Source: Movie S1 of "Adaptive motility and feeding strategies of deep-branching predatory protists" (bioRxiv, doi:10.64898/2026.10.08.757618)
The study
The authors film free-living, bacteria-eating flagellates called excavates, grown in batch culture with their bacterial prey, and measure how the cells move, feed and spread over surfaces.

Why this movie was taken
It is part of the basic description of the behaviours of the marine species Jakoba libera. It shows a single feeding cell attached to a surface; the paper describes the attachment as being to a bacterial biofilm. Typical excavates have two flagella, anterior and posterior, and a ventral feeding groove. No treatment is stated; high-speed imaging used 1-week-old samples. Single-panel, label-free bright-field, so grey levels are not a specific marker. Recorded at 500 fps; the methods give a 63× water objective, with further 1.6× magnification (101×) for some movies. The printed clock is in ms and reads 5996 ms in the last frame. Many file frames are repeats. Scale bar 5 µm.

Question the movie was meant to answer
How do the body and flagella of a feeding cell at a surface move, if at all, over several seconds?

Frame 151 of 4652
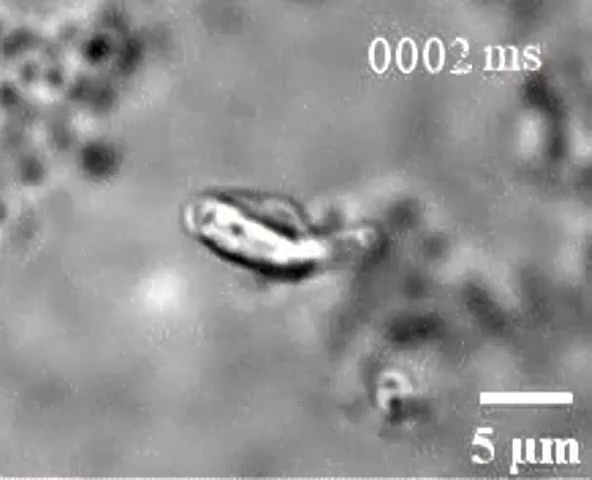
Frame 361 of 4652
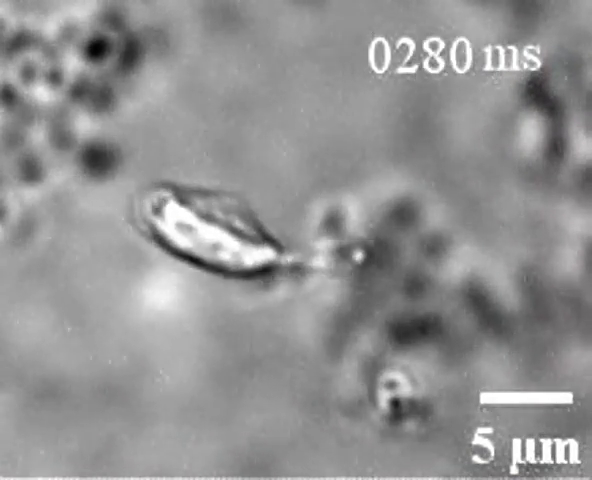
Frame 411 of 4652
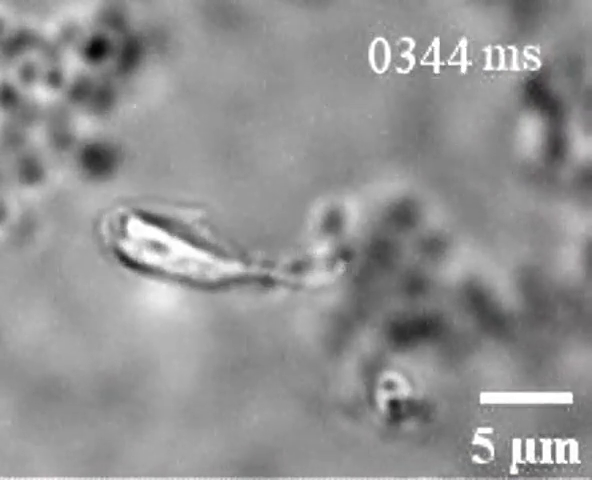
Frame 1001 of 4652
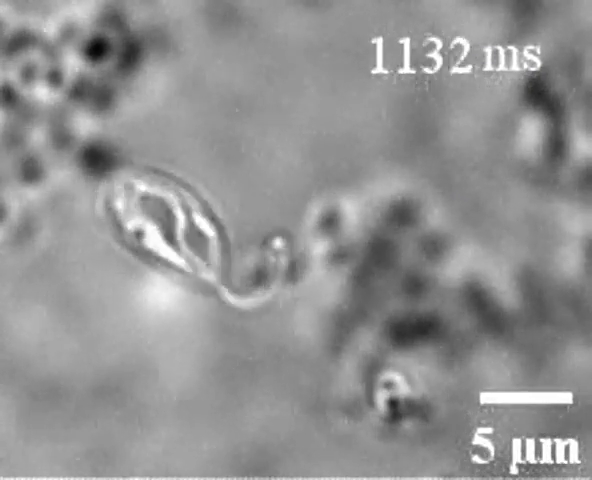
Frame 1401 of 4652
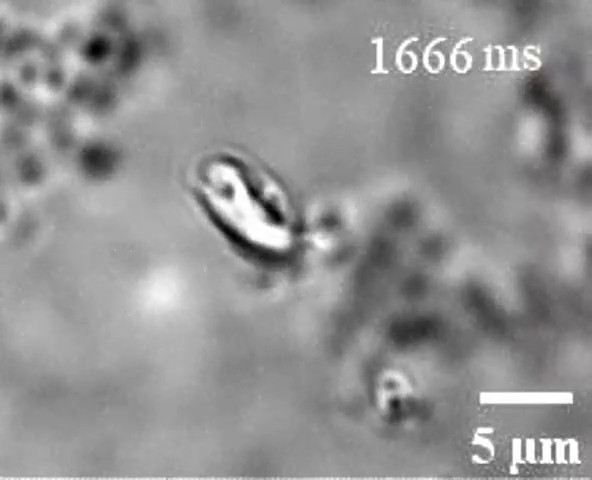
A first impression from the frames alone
The anterior flagellum starts and stops while the posterior one apparently keeps beating. During rests the body hardly moves and the anterior flagellum stays folded or changes only slowly, yet fine contrast in the groove keeps changing. When the anterior flagellum reopens, rocking returns. This suggests separate control of two flagella in one cell, with continuous pumping as a base state and rocking added in bouts. The pauses last from below 0.1 s to about 0.34 s, so switching is fast enough for membrane signalling, though no signal was recorded. What rocking does for feeding is unknown.

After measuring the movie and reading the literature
One flagellum pauses while its partner keeps beating
In one tethered bacteria-eating cell, rocking driven by the front flagellum pauses for a fraction of a second while fast movement goes on in the feeding groove where the rear flagellum lies, as the source paper already states.

Limits first. One cell was counted. Its posterior flagellum could not be traced in any rest, because only every eighth frame was available, and one of the five rests shows no fast groove rhythm.

Jakoba libera feeds while tethered by its anterior flagellum, with the posterior flagellum in a ventral groove. Rocking at 16-18 Hz, up to 0.96 um sd, falls to 0.04-0.08 um in four of the five listed rests. The fifth, 3756-3832 ms, still moves appreciably, and the anterior stub there has a 17 Hz component, so the front flagellum probably had not stopped. In the others the stub changes slowly instead of freezing.

The groove does not go quiet. With the dorsal edge registered and in-plane motion, stretch and contrast change removed, it varies 2.7 to 5.9 times more than the dorsal body in five of five rests. A rhythm at 35.0 and 31.5 Hz stands out in the first and last rests, beyond every one of 1000 shuffles. Two other rests have nominal peaks at 35.5 and 32.0 Hz that would not survive correction, and the rest at 4674-4844 ms has none (p=0.105). Sampling leaves aliases near 60 Hz open. Dorsal body and anterior stub show only slower peaks. Those slow peaks, significant in places, mean that some body motion remains; out-of-plane roll was not tested. The posterior flagellum is seen as a wave in the groove during rocking. That the same flagellum causes the change in rests is an inference, a strong one for the first and last.

The source paper already has this. It describes oscillatory and quiescent states, assigns rocking to the anterior flagellum, and says the posterior one beats consistently within the groove and contributes little to displacement. Fig. 2a,d shows both states, with still stretches up to about 1.5 s, longer than this clip's. Fig. 1 and supplementary page 4 add anatomy and swimming only. The nearest other paper opened describes a groove-bearing predator whose anterior flagellum stops on prey contact while the posterior continues.

Separate activity of the two flagella is therefore supported in this cell and expected from print. Separate control is not shown: no signal was recorded, a mechanical stall is possible, and continued feeding flow was not measured. None of three other movies gives a second case. What is left as new is one possibly aliased frequency in two rests of one cell. Comparing the groove beat at full rate in and out of rests is the useful next step.

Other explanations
1. Body roll or compression makes the flicker. Against: after in-plane affine removal groove change remains 2.7-5.9 times dorsal in 5 of 5, with a fast rhythm in 2 of 5 that the dorsal box lacks. For: slow dorsal peaks in 4 of 5 rests show residual body motion, out-of-plane roll is untested, and rest 4 has no rhythm. About 8%.
2. Codec, sampling or saturation artefact. Against: dorsal body, stub and groove share codec and clock; only the groove is fast. Saturation affects amplitude. About 2%.
3. A bacterium jiggling in the groove as sole cause; could supply the ring-like spot in the last rest. About 3%.
4. Anterior pause is a mechanical stall against biofilm, not cell control. Not distinguishable here; about 30%. It challenges the control reading only.

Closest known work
Nearest apart from the source: PMC13128348 (opened). In Nebulomonas marisrubri the anterior flagellum stops on prey contact while the posterior beats on in the ventral groove; in a colponemid the posterior slows or pauses while the anterior continues. Same: one flagellum inactive, the other active. Differs: eukaryote-eating species, during prey capture or turning, not rests of a tethered bacterivore.
PMC12423646 (opened): vaned flagellum in a groove as a feeding pump; no pauses in passages read.
PMC11145212 (Suzuki-Tellier et al. 2024; not in the open collection): likely most relevant, unchecked.
PMC3973360: search result only, not opened.
Left as new: only a rest-period groove frequency, possibly aliased, in 2 of 5 rests of one cell.

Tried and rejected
Full-rate decoding failed. Whole-cell registration drifted and was replaced by dorsal-edge registration; a bad frame near 5475 ms led me to use 5490-5665 ms. My first report tested 2 of 5 rests; extending to all five weakened the claim. The quadratic detrend added there also turned the dorsal box from no peak (p=0.96, 0.86) to slow peaks (p=0.031, p<0.001), so slow peaks depend on processing; the fast groove peaks in the first and last rests did not change. A first attempt crashed. Groove beat during rocking was not measured because the cell turns through focus.

